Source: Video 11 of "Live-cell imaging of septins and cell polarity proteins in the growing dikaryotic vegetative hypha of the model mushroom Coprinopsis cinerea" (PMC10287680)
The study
The authors tag septins, cell polarity proteins, F-actin and nuclear proteins with fluorescent proteins in the mushroom Coprinopsis cinerea and film living vegetative hyphae. These hyphae grow at the tip and are dikaryotic: cells carry two nuclei, one from each mating partner.

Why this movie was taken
It is part of the description of the nuclei in the hypha. The dikaryon is a cross of a histone H1-EGFP strain (292'#10) with strain Okayama-7; no drug treatment is described. The tagged gene is inserted at random, so native H1 is also present. Three stacked panels show the same field: BF (bright field, top), CcH1-EGFP (green, marks nuclei, middle) and Merge (bottom). Wide-field Nikon E600 microscope with Arduino-controlled filter changes. No clock is printed; the related figure shows images every 40 s, but the movie's interval is not stated. The scale bar carries no number; it is 10 µm in the related figure.

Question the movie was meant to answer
How do the nuclei move and change over time in a growing dikaryotic hypha, including when they divide?

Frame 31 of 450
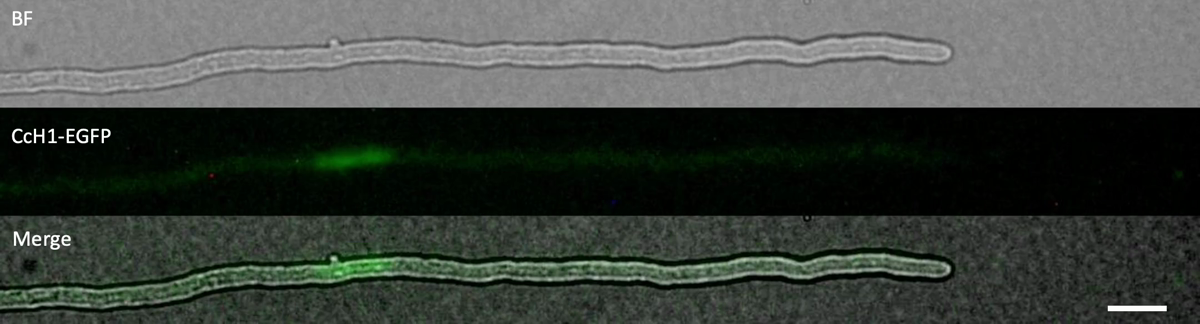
This is the leading stretch of a dikaryotic hypha, a walled tube that lengthens only at its apex, where secretory vesicles deliver membrane and wall material. In *Coprinopsis*, the apical cell typically carries one nucleus from each mate, and cytoskeletal motors keep the pair moving forward behind the tip. In such dikaryons, the two nuclei normally divide together while a hook-like clamp grows from the side wall. One daughter nucleus passes through the clamp, and septa then restore one nucleus of each type per cell. H1-EGFP binds linker DNA between nucleosomes, so it reports where chromatin is and how compact it is. The movie asks whether the nuclei keep pace with the tip, and when they condense and separate.

At present the hypha looks like a polarised cell with a smooth, rounded apex. Chromatin lies in one elongated patch roughly 100 µm behind the tip, taking the bar as 10 µm. The patch is about 12 µm long, so it is probably both nuclei in tandem, stretched or blurred by wide-field imaging. Nothing shows condensation or separated daughters, which fits interphase. The faint signal along the tube could be unbound H1-EGFP or autofluorescence. A tiny knob on the wall beside the nuclei could be an early clamp or merely attached material; one frame cannot decide.

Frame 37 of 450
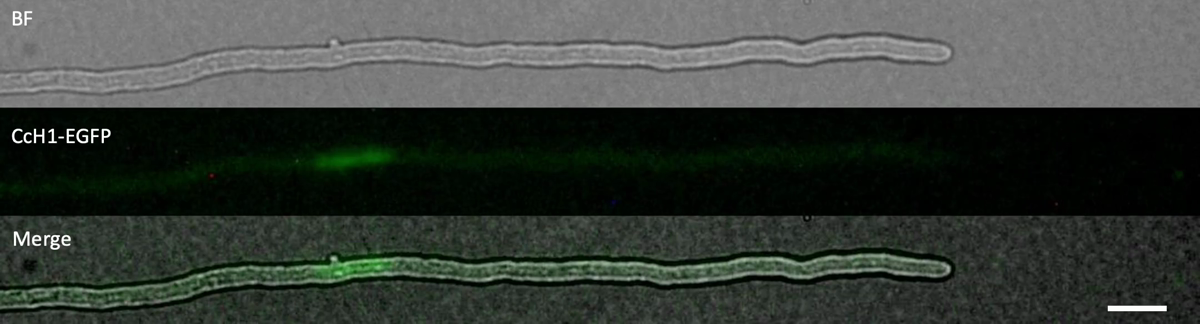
The hypha shows no measurable growth or nuclear movement here: the apex stays in place, and the H1-EGFP patch remains one elongated mass about 100 µm behind it, without condensing or splitting. The chromatin therefore still looks interphase, and the small knob beside it has not grown into a clamp.

This stillness probably does not mean that tip extension or nuclear transport has stopped. Even the fine granules in the cytoplasm just behind the apex keep their arrangement, whereas organelles in a living hypha normally jostle and stream within seconds. The movie is most likely holding a single time point over these frames, so the slightly crisper outline of the nuclear patch should not be read as chromatin compaction. Whether the nuclei keep pace with the tip can be judged only once the apex itself advances.

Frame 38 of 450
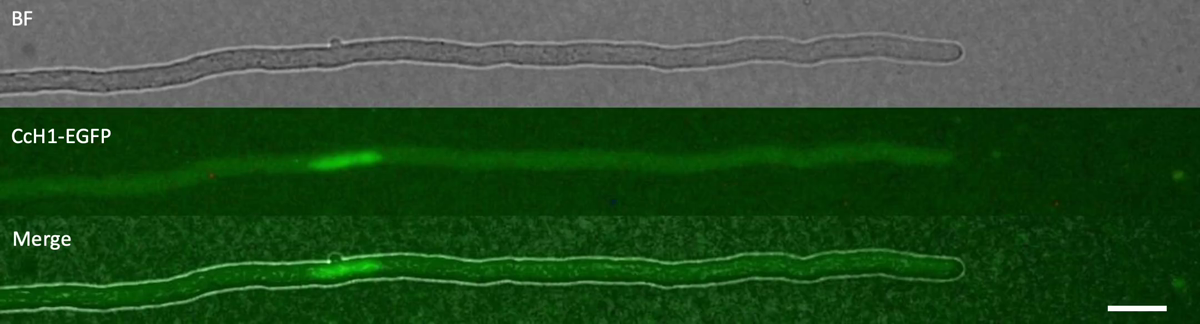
The hypha has now extended: its apex sits roughly 1 to 2 µm further forward, taking the bar as 10 µm, while the knob on the side wall stays in place, so the field has not drifted. This is what tip growth predicts, with new wall and membrane added at the dome while the older wall stays fixed. A focus change shifts the outline slightly, so the distance is approximate. The fine cytoplasmic texture has also changed, supporting the earlier idea that the movie was holding one time point.

The nuclei did not follow this step. The H1-EGFP patch remains one elongated mass, lying about 1 to 2 µm further back, so the gap to the tip has widened slightly. Nuclear transport probably pauses or oscillates rather than matching each growth increment, but one step cannot establish that. Chromatin is not demonstrably denser, because the background outside the cell brightened too. The knob has not enlarged, and nothing indicates mitosis.

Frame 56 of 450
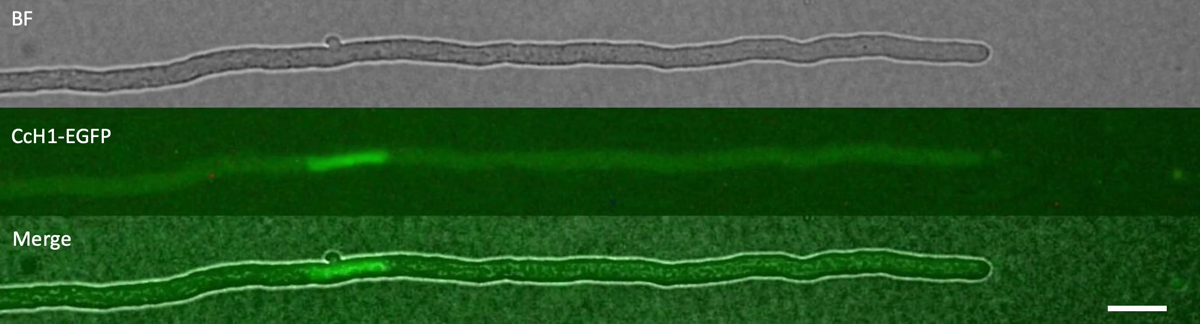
The apex extends steadily while the nuclei hold beside the side-wall knob. The tip gains about 5 µm in three similar steps of about 1.6 µm, as expected from continuous vesicle delivery. At the 40 s between time points stated on the movie's opening card, that is roughly 2.4 µm/min.

The H1-EGFP mass first shifts forward by 1 to 2 µm, then its rear draws back into a tapered tail, lengthening it from about 12 to 16 µm before it partly shortens. Its leading end then stays put, now about 103 µm from the tip. Motors probably pull the nuclei in opposing directions, or the two slide along each other; wide-field blur hides any boundary. No condensed or separated chromatin shows mitosis.

The knob is growing: its base widens from about 2 to nearly 3 µm, with the gain mostly on its rear side. Attached debris would not enlarge like this, so it is probably an early clamp, built by local wall and membrane delivery while the tip keeps its own supply. Nuclei parked beside it would fit preparation for division.

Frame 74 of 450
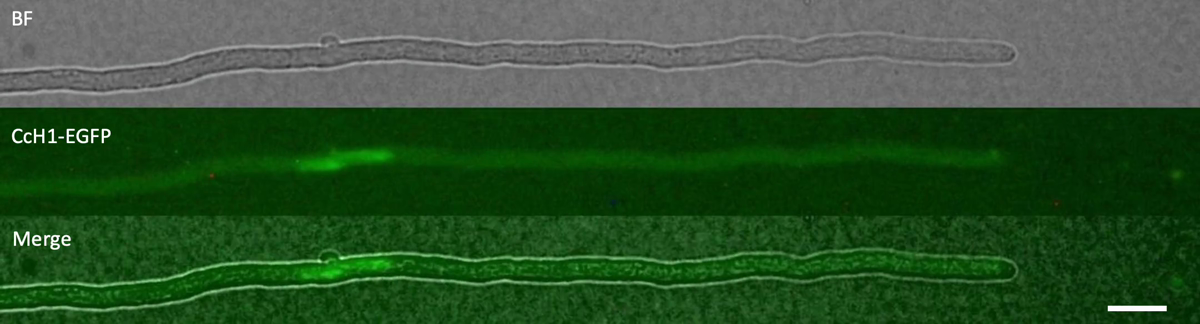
The two nuclei now seem to lie staggered beside the side-wall knob, which supports the earlier idea that they slide along each other. The H1-EGFP mass lengthens from about 14 to 17 µm as its rear slips back about 2 µm and its front advances about 1 µm, then it shortens slightly. It now has a step: the rear part hugs one side of the cell and the leading part the other, overlapping under the knob. That probably marks one nucleus from each mate, moved by opposing cytoskeletal forces, although a single bent nucleus would look similar. Their chromatin has neither condensed nor split into daughters.

The apex gains another 4 µm or so in even steps, leaving the nuclei about 107 µm behind. Growth therefore does not depend on nuclei following closely. The knob keeps enlarging: its rear margin creeps back by nearly 1 µm while its front edge stays fixed, so its base now exceeds 3 µm. Growth directed away from the tip is what a clamp hook does.

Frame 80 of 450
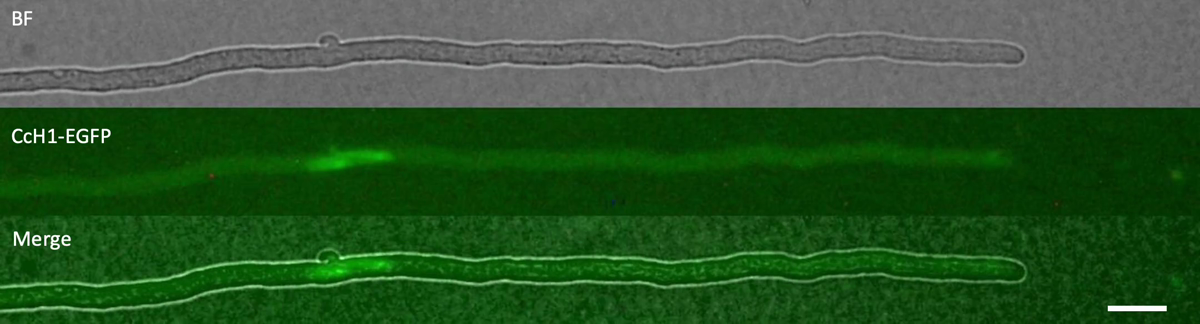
The rear nucleus appears to move back toward the knob, so the pair draws together: the rear of the H1-EGFP mass advances about 1.5 to 2 µm while its leading end holds, shortening it to roughly 14 µm. This reverses the earlier rearward slip, as expected if opposing motor forces shift the nuclei while keeping them near a chosen site. The staggered overlap persists without separated daughters, and shortening alone does not show mitotic condensation.

The knob now looks more like a clamp than debris. Its cytoplasm seems to open into the hypha at the front of its base, and it curves rearward like a hook. A faint H1-EGFP projection at this opening, barely visible before, is clearer. It could be a nucleus starting to probe the clamp, or unbound H1-EGFP in its cytoplasm. In *Coprinopsis*, one nucleus is known to enter the clamp before the paired divisions.

The apex adds another 1.6 µm or so, so tip growth continues unchanged.

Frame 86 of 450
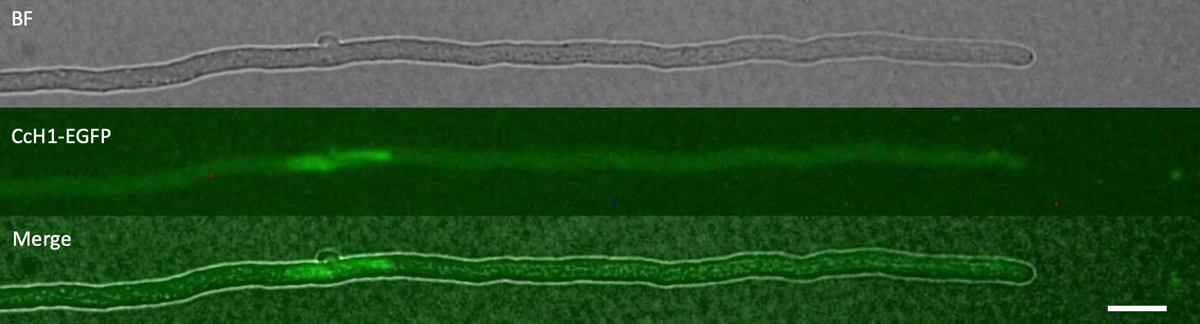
The two nuclei now slide apart, reversing the approach seen in the last note. The rear nucleus slips about 2 to 3.5 µm away from the tip while the leading end of the other holds still, lengthening the H1-EGFP mass from about 14 to 17 µm. Both ends of the rear nucleus shift the same way and a notch opens beneath the knob, which favours two separate nuclei over one bent nucleus. Drawing together was therefore not yet a final approach; motors probably still pull each nucleus independently.

The faint projection stays at the base of the knob and now appears to arise from the back end of the leading nucleus. That nucleus may be tethered there and be the one that enters the clamp, although no chromatin clearly fills it. The knob is not measurably larger, and neither nucleus has condensed into a compact mitotic mass.

The apex adds another 1.6 µm or so, leaving the leading nucleus about 107 µm behind.

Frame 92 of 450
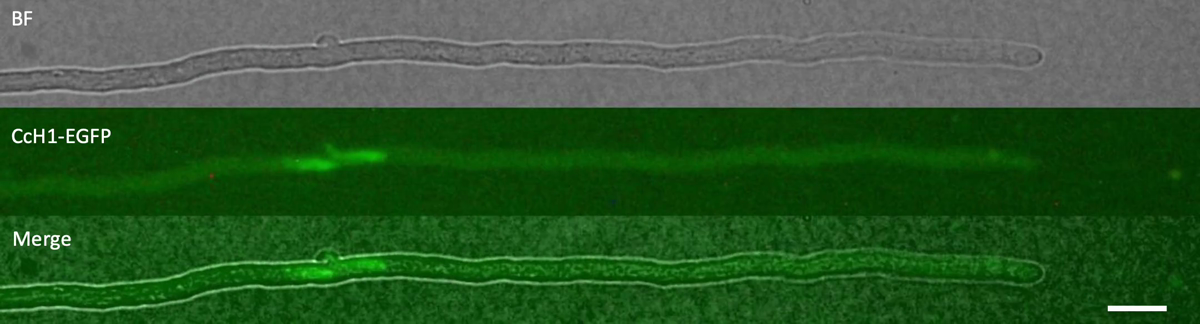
The leading nucleus now appears to be sending its rear end into the clamp. The H1-EGFP projection is brighter and thicker, runs continuously into this nucleus, and tilts back and up into the knob's lumen, while the nucleus's front end draws back about 0.5 to 1 µm. This strengthens the idea of a tethered nucleus over unbound H1-EGFP, since loose protein would probably fill the whole knob. Pulling by microtubule motors anchored in the clamp is a plausible cause, but nothing here labels them.

The brightest part of the rear nucleus shifts forward by about 1 µm, leaving a faint tail behind. The pair therefore gathers again under the knob, partly undoing the last separation. Most chromatin remains in the main hypha, elongated and uncondensed, so neither nucleus is visibly in mitosis.

The knob keeps its rearward hook with little enlargement. The apex gains roughly 1.4 µm, so the leading nucleus trails by about 109 µm: extension continues while the nuclei stay at the clamp.

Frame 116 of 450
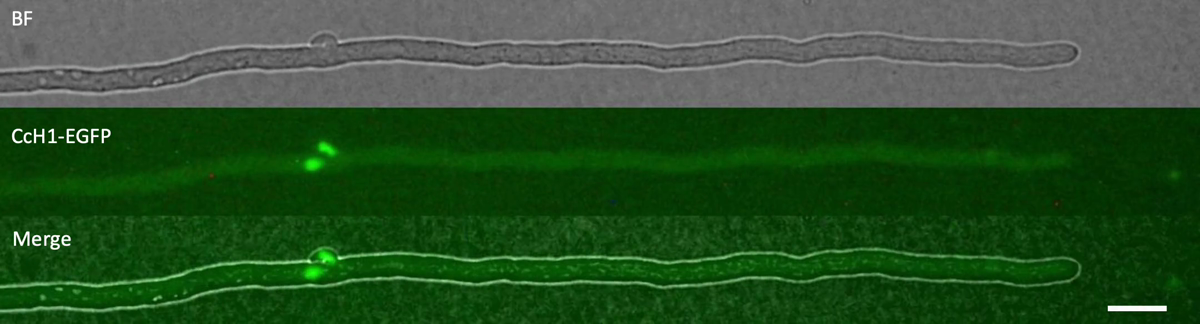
Both nuclei have now condensed, and the leading one has been drawn into the side-wall knob, which settles the knob's identity as a clamp cell. The nucleus's narrow rear end reaches deeper into the clamp first, while its main body thins and lags in the hypha. The body then follows abruptly, its front retreating about 8 µm overall, most of it in one 40 s step, until a bright mass about 3 µm long sits in the clamp lumen. That end-first entry suggests pulling on one attachment point, probably the spindle pole body, by dynein on microtubules, though neither is labelled.

The rear nucleus stays in the main hypha just below and shrinks to a similar compact mass. H1-EGFP brightens as both shorten, favouring chromatin packing over mere end-on viewing. Their near-simultaneous condensation fits synchronous entry into mitosis. These two masses trace back to the two original nuclei, so they are not daughters; neither has visibly divided.

The clamp makes room meanwhile, extending rearward until its base lengthens from about 4 to 5 µm. The apex gains another 6 µm or so, so tip growth continues through clamp growth and nuclear condensation.

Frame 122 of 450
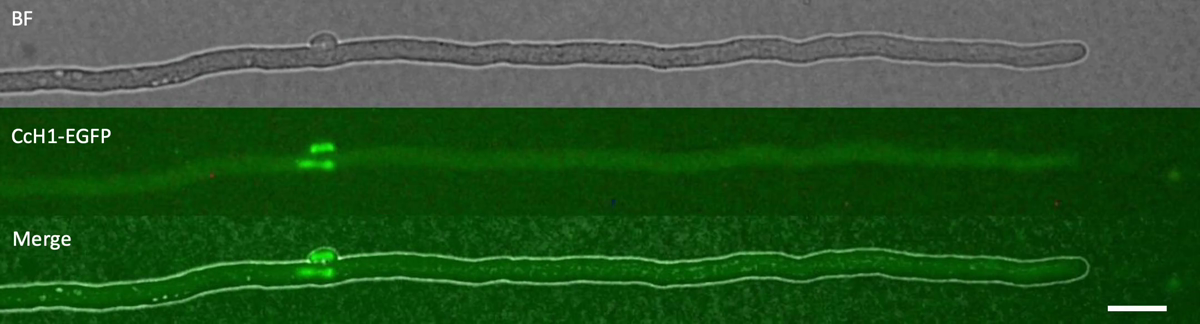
Both nuclei appear to have begun separating their chromosomes, almost in synchrony. In the main hypha, the compact H1-EGFP mass lengthens from about 3.5 to 6.5 µm and becomes two bright lobes roughly 3.5 µm apart, still joined by dimmer chromatin. The nucleus in the clamp is less advanced: it swings from oblique to nearly parallel with the hypha and becomes a bar about 4 µm long, brighter at both ends. Unlike the earlier interphase stretching, each mass divides its chromatin between two dense ends, which favours early anaphase. Chromosomes spread along a spindle before anaphase remain possible, because neither pair is fully apart.

Two side-by-side spindles probably drive this, one in each compartment and both along the hyphal axis; microtubules are not labelled. In clamp-forming fungi, this arrangement sends one daughter of each nucleus forward, preserving the mixed pair. No septum is visible yet.

The apex gains another 1.4 µm or so, so growth continues through chromosome separation.

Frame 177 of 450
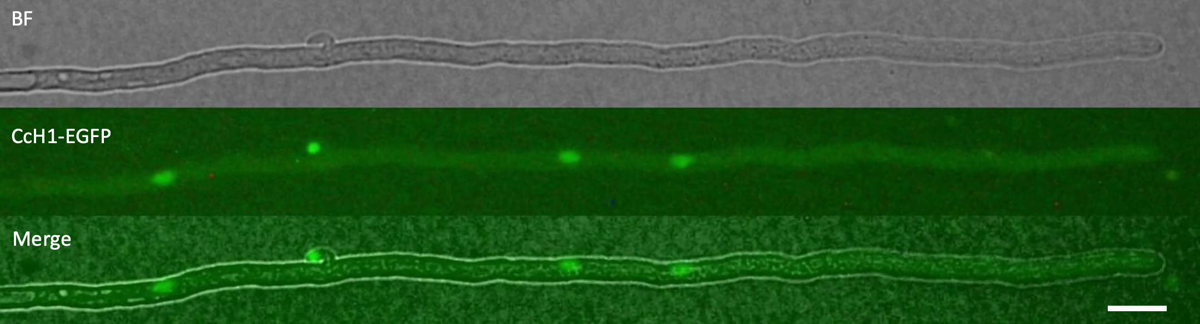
Both nuclei complete mitosis, confirming the earlier anaphase reading: two H1-EGFP masses become four. From each spindle, one daughter goes forward; the main-hypha nucleus's other daughter moves back, while the clamp nucleus's other daughter stays in the hook.

The forward daughters first sit together in front of the clamp. One then runs ahead in steps of up to about 15 µm per 40 s, followed more slowly by the other; their gap peaks near 31 µm, then closes to about 19 µm as the follower catches up. The leader is now about 80 µm from the tip, closer than before. Such bursts suggest motor transport along microtubules. Just after separation the clamp's daughter lies by the clamp mouth and the other deeper in the hypha; the deeper one leads, so the leader probably came from the main-hypha nucleus and the pair has probably swapped order, as reported in *Coprinopsis*.

The three hyphal daughters become larger and dimmer, consistent with decondensation; in *Schizophyllum commune*, nuclei also enlarge during the rapid telophase movement [PMC8950801]. The clamp daughter stays compact, about 27 µm from its partner, probably because the hook has not yet fused. No septum is resolved. The apex gains about 13 µm, so growth does not pause.

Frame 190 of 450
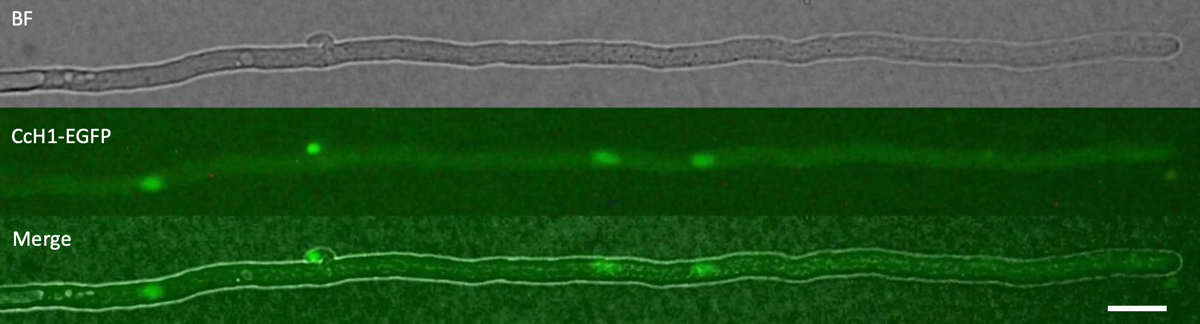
The forward pair is now keeping pace with the tip, whereas before division the nuclei fell behind it. In the first step, both nuclei advance about 2 µm while the apex gains about 1.6 µm. In the second, the leader moves another 1.6 µm or so, roughly matching the tip and staying about 82 µm behind it. The follower jumps about 4 µm, narrowing their gap from about 19 to 17 µm. During this jump its H1-EGFP mass lengthens along the hypha from about 3.5 to 4.7 µm, as expected if motors pull a soft nucleus from its front, though defocus may add to this. Each nucleus probably has its own motors, with the leader already settled into its position.

Behind the clamp, the subapical daughter retreats about 2.5 µm, then nearly stops. Its partner stays compact and stationary in the hook, now about 28 µm away, so neither release from the clamp nor re-pairing is visible yet. A septum still cannot be resolved.

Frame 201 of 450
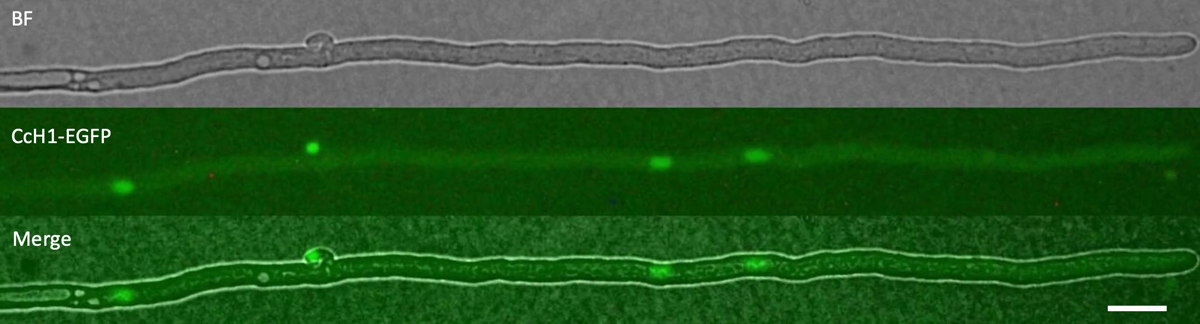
The forward pair now travels as a unit and gains on the tip. Both nuclei advance about 5 to 6 µm in the first step and about 4 µm in the second, while the apex adds only about 1.5 µm each time. The leader's distance to the tip falls from about 82 to 76 µm, so the earlier suggestion that it had settled into position was wrong. Their spacing holds near 16 µm, which suggests coordinated motors or a shared microtubule track. The leader's front briefly tapers to a point, as expected if it is pulled from ahead.

Behind the clamp, the subapical daughter resumes its retreat at about 2.5 µm per step. A round body, probably a vacuole, moves toward the clamp meanwhile, so bulk cytoplasmic flow alone is unlikely to carry that nucleus back. Its partner remains compact in the hook, now about 33 µm away, so this cell is still not re-paired. Neither fusion of the clamp nor a septum is resolved.

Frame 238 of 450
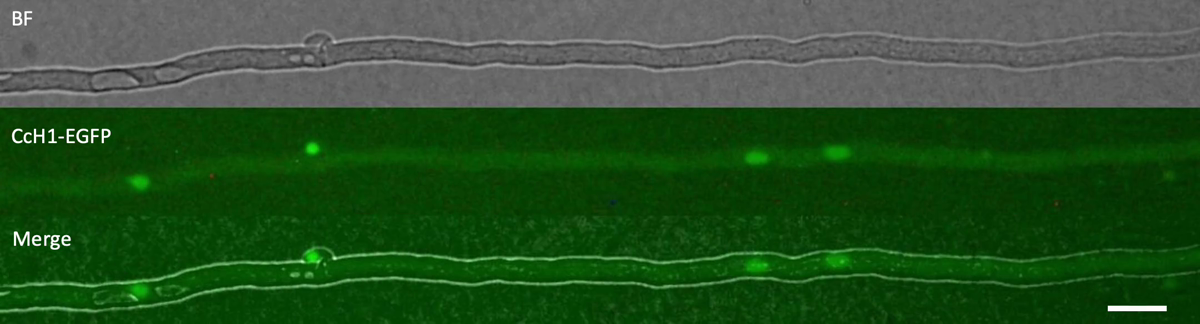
The forward pair continues toward the tip by alternating steps, so it no longer moves as a rigid unit. The leader first jumps about 3.5 µm while the follower gains only 1 µm. The follower then makes two jumps of about 4.5 µm, and their gap goes from about 16 to 19 and down to 14 µm. Overall, they advance about 14 and 16 µm. Separate motor attachments, loosely coordinated, would explain this better than a rigid link. The apex has left the field, so whether the pair is still gaining on it cannot be measured.

Behind the clamp, the subapical daughter ends its retreat, wavers, then returns about 3 µm toward the clamp, as expected if it is heading to re-pair. Vacuoles also advance past it and gather just behind the clamp base. They do not pass further forward. A faint line now reaches into the hypha from the clamp base, opposite a dark spot on the far wall, and an oblique line begins to cross the clamp mouth. These are probably septa under construction, separating the daughters about 11 minutes after chromosome separation began. The clamp nucleus remains compact and trapped, about 30 µm from its partner.

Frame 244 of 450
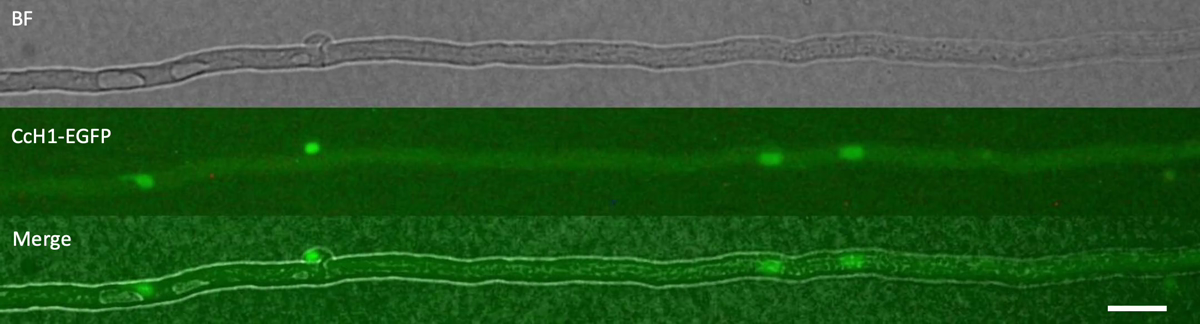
The forward pair again moves as a unit: both nuclei advance about 2.4 µm in one step, and their gap holds near 13.5 µm. This differs from the alternating jumps just described, so coupling between the two nuclei seems intermittent. Independent motors on shared microtubules could produce both patterns, although neither is labelled. Both nuclei keep their size and diffuse H1-EGFP signal, as expected for interphase. The grainier cytoplasm around them mostly reflects a focus shift, and the apex is still out of view.

Behind the clamp, the subapical daughter creeps roughly 1 µm closer, trailing a faint rear tail. The vacuole ahead of it moves about 2.5 µm in the same direction, so passive drift with the cytoplasm could contribute, but the nucleus lags. Two small vacuoles at the clamp base now look like one, through fusion or defocus. The clamp nucleus remains compact and in place, about 28 µm from its partner, so release and re-pairing have not begun visibly.

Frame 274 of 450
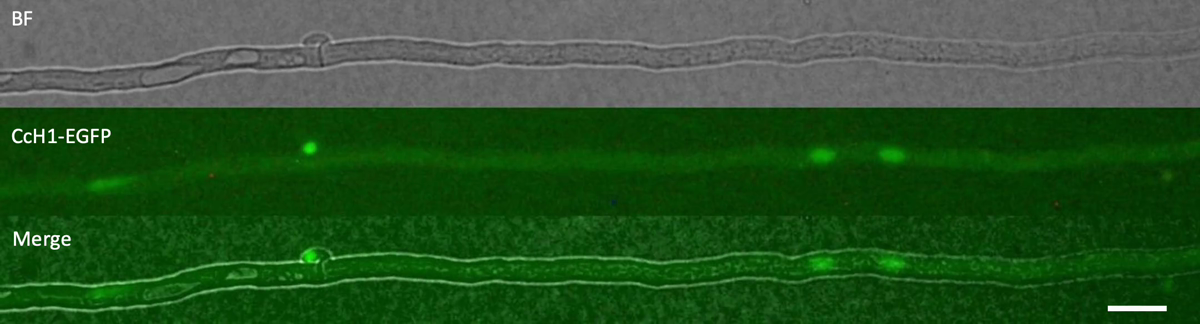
The subapical daughter loses its progress toward the clamp, so re-pairing is delayed. It creeps forward about 2 to 3 µm, drawing out a long tail beside a large vacuole, then slips back about 9 µm in one step and ends as a dim, stretched mass about 35 µm from its partner. The tail may have stayed attached behind and pulled the body back through motor force or recoil. The vacuoles advance about 8 to 9 µm and the large one passes the nucleus, so bulk flow is a poor explanation for its movement; squeezing past may even hinder it.

Septation now looks complete. The faint line under the clamp base becomes a continuous wall-to-wall septum, roughly doubling in contrast between two time points and keeping that contrast through later focus changes. An oblique line also closes the clamp mouth, so the clamp nucleus, still compact, is shut off from the forward cell and can probably leave only rearward. Vacuoles still collect behind the septum.

Ahead, the leader advances steadily by about 1.4 µm per step, close to the earlier tip rate. The follower moves slightly faster, narrowing their gap to about 12 µm, which fits a pair drawing together in interphase.

